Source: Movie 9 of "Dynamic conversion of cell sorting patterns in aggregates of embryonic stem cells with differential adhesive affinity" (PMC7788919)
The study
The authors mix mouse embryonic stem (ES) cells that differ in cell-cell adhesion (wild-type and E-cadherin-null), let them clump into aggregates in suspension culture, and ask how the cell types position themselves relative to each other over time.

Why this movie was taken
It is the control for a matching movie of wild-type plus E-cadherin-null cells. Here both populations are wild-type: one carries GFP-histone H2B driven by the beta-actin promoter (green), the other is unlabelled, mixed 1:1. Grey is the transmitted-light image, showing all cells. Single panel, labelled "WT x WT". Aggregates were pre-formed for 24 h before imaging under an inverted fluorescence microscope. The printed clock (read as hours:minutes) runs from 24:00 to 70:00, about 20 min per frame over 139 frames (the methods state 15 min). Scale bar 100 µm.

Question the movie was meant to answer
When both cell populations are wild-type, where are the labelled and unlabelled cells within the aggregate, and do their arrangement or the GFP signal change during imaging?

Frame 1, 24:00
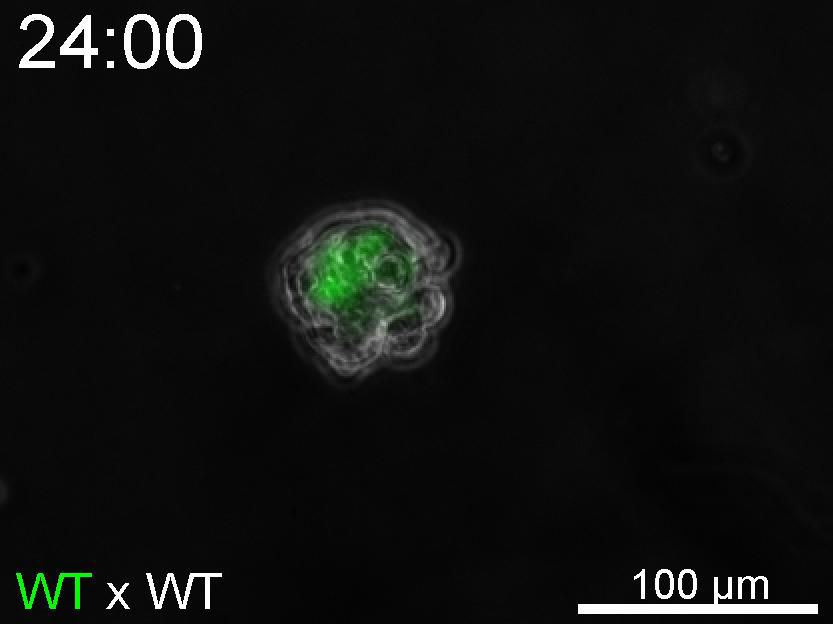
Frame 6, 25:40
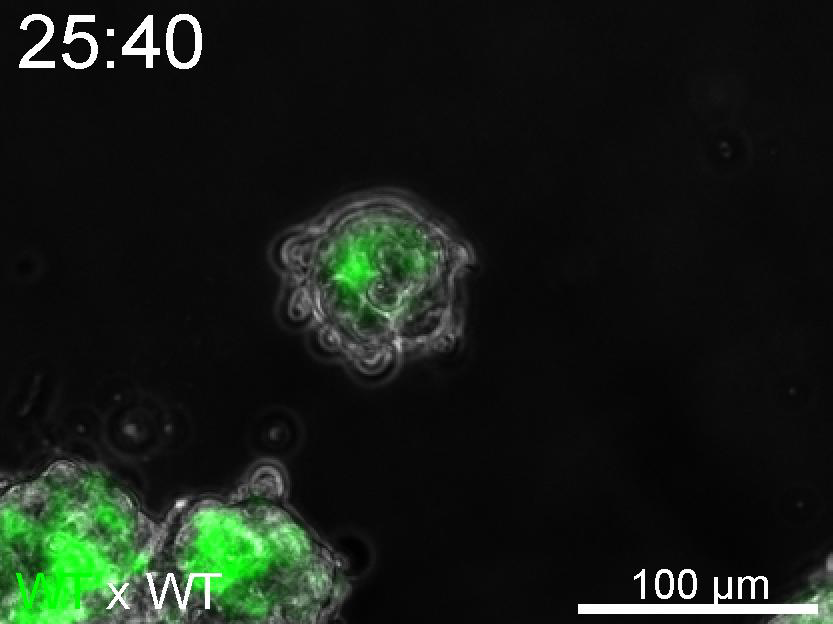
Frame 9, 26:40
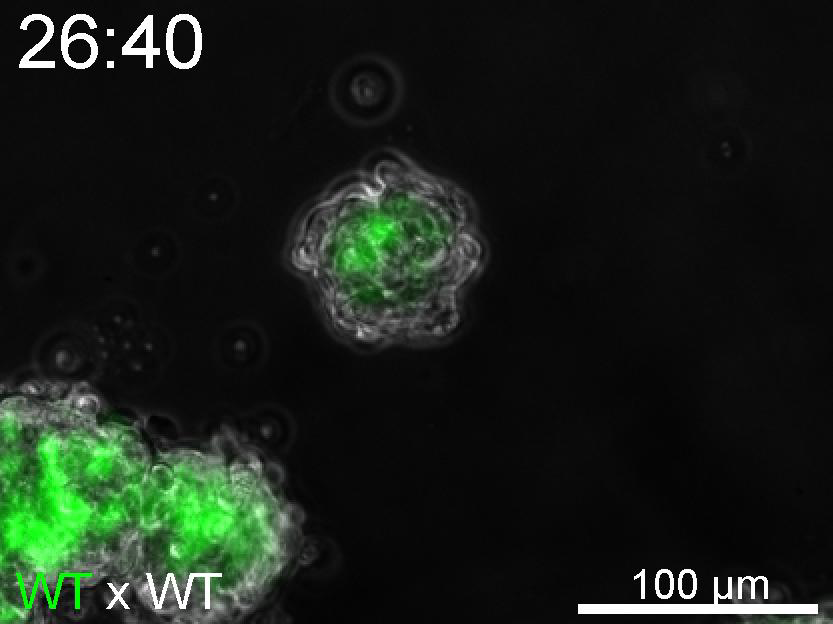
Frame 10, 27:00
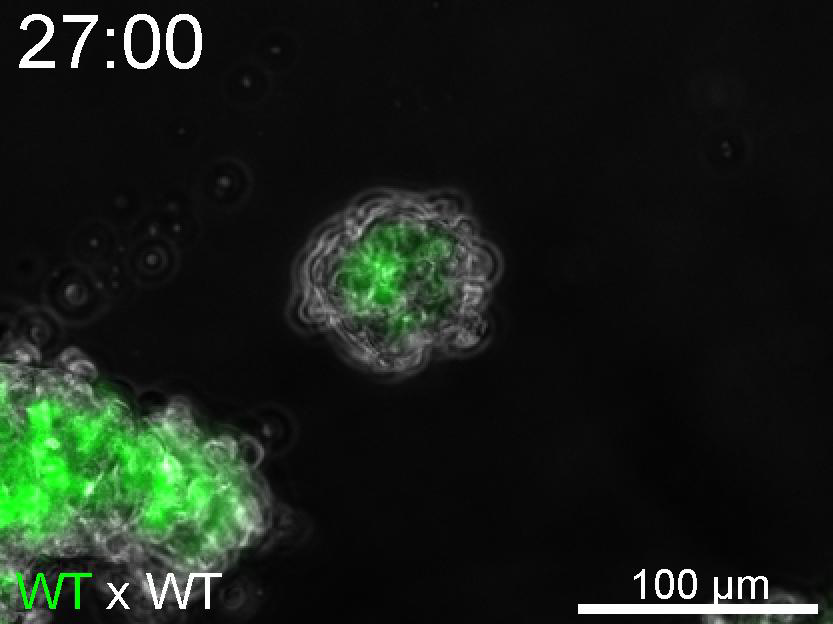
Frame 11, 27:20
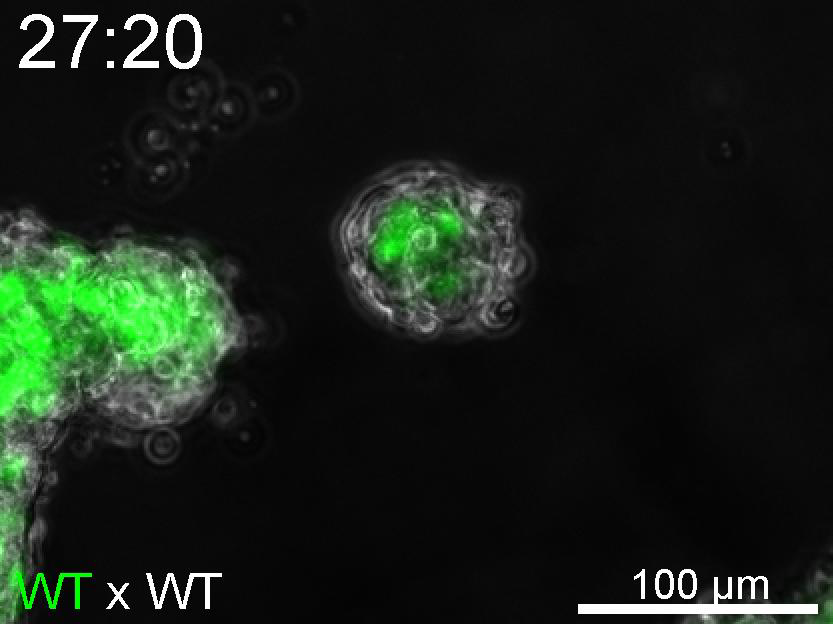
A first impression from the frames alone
Wild-type control shows a labelled interior and nearly unlabelled rim for about 14 h, then loses it. Matched adhesion gives no reason for a core and rim. Yet until about 38 h the H2B-GFP cells lie inside a rim at least a cell thick in places. The outer 12 µm has 3-11% of the interior's mean GFP by the notes' measurements, and an evenly labelled ball would give about half. By 70:00 labelled cells sit just beneath the surface and the outer zone reaches about a third of the interior's mean. Chance assembly of a small ball is the simplest explanation. A transient bias is also possible: the labelled line may adhere or contract slightly more, or unlabelled cells may have joined later. This matters because one time point from this control could be mistaken for sorting.

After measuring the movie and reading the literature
One control aggregate starts as core and rim
In one filmed ball made of two wild-type stem cell lines, the labelled cells first sat in the middle under an almost unlabelled rim and later reached the surface on one side only; this strict pattern was seen in 1 of the 6 wild-type mixtures measured, so it looks like a chance arrangement rather than sorting, although that cause was not tested.

Three tests that a cause would need are missing: the coat formed before filming, the label was never swapped, and adhesion of the two wild-type lines was not compared. The strict pattern appears in 1 of 6 wild-type mixtures measured, so what follows describes one aggregate.

That aggregate starts layered. From 24:00 to about 38:20 its labelled cells lie inside a nearly dark rim. The outer 12 µm carries 1-4% of the interior's mean GFP, where an evenly labelled ball would give about 53%. Phase halo and loosely attached cells exaggerate the rim, but with 5 µm removed the outer half of the projected area still holds only 5-11% of the GFP, against 35% for an even ball. The rim is not perfect: at two sampled times GFP came within 10 µm of the mask edge over 11-14% of the outline.

'Then loses it' needs narrowing. After about 40 h labelled cells approach the surface on one side. The north-east gap shrinks to 8-10 µm while the south-west gap grows to about 40 µm. The aggregate ends lopsided, not mixed.

By the same measure, the single matching film with E-cadherin-null cells starts at 0.05-0.065 and later reads 0.15-0.27; the control goes from 0.01-0.05 to 0.26. This crude measure therefore does not separate these two films, except in timing: the null film rises at about 32 h, the control later.

Elsewhere the pattern mostly fails to repeat. In the formation movie, one of three measured aggregates has a milder core. Confocal stacks at 24 and 48 h have outer GFP shares of 0.47 and 0.48, against 0.46 for DNA stain. The paper's averages over 59 and 228 wild-type aggregates are close to DNA stain, and an earlier paper describes a checkerboard for the same lines. These negatives are weaker than they look: neither my confocal measure nor the paper's finds a core in the 24 h null mixture.

The best explanation is assembly history: a labelled clump gained an unlabelled coat, then grew until one patch met the surface. This is inference. Independent placement of well-mixed cells is a poor account; chance among clumps is adequate. A difference between CFG37 and RW4, which are separate lines, remains possible. Display clipping and blur also contribute.

Fig 4B shows the core and rim, though the text says no sorting pattern was seen. The lesson is modest: one control aggregate can imitate sorting. Confocal scoring of many small aggregates at 24-38 h, with the label swapped, would settle it.

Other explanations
1) Line difference: GFP line CFG37 slightly more cohesive or contractile than RW4 (about 20%). For: the controls are two separate lines, not one line with and without label; the Western blots are headed simply WT; Movie 1 fringes look mainly unlabelled (not counted reliably); some mixed aggregates in Fig 1E look green-cored (not measured); confocal GFP rises slightly with depth in both wild-type stacks (mean rho 0.13 and 0.16), but equally in the null stack (0.14). Against: GFP share equals DAPI share in both wild-type stacks; Fig 3E gives about 45% outer GFP at 24 h (n=59) and 41% at 48 h (n=228) against DAPI about 47% and 43%; the 2014 study reports a checkerboard for this pair at 2 days. These averages are insensitive to a core, since the null mix at 24 h was also not significantly lower.
2) Optics and display: blur, clipped black level, phase halo and loose cells widening the rim (about 15% as main cause; likely contributes). For: hard zeros and halo rings; even Movie 1's almost all-green cluster read 0.25 with a 5.8 µm gap at 24:00, below the even-ball 0.354. Against: that cluster read 0.32 with a 2 µm gap at 30:00, far above 0.01-0.05; removing 5 µm leaves only 0.05-0.11; GFP later lies close to the edge in this same aggregate. Movie 1 uses another display, so it is an imperfect control.
3) Viewing angle or rotation (about 5% alone): a labelled surface patch may lie above or below the plane early and swing to the side. One widefield plane cannot exclude it.

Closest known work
PMC7788919 (source, opened): Fig 4B shows this aggregate without remark; averaged controls show no bias. Nearest other paper, PMC3925315 (opened in passages): the same lines CFG37 + RW4 mixed equally, confocal at 2 days, described as a checkerboard; wild type at the core only with E-cadherin-null cells. Same: lines and assay. Different: fixed time, later than the early rim here. Left as new: only the measured early rim and one-sided later contact in a single aggregate already printed in Fig 4B. PMC9481465 (not opened, abstract only): sorting by cadherin code and cortical tension between different stem cell types.

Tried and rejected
First segmentation run returned nothing and was redone at half resolution. The fixed 12 µm rim was supplemented by a fractional rim and the paper's equal-area ROI, because diameter grows 1.7-fold. Confocal nuclear classification gave fewer GFP-positive nuclei in the outermost quartile (Movie 5: 0.13 vs 0.25 overall; Movie 7: 0.20 vs 0.30), but null Movie 4 gave 0.23 vs 0.30 and the threshold changes by slice, so it shows no line bias; single-slice GFP shares ranged from 0.32 to 0.59, lowest near the pole. The Movie 1 free-cell count was rejected because debris was counted, and several Movie 1 outlines merged or were cut by the frame. Neighbouring aggregates in this movie are cut by the frame; they are green near parts of their edge with some unlabelled fringe, inspected but not measured.

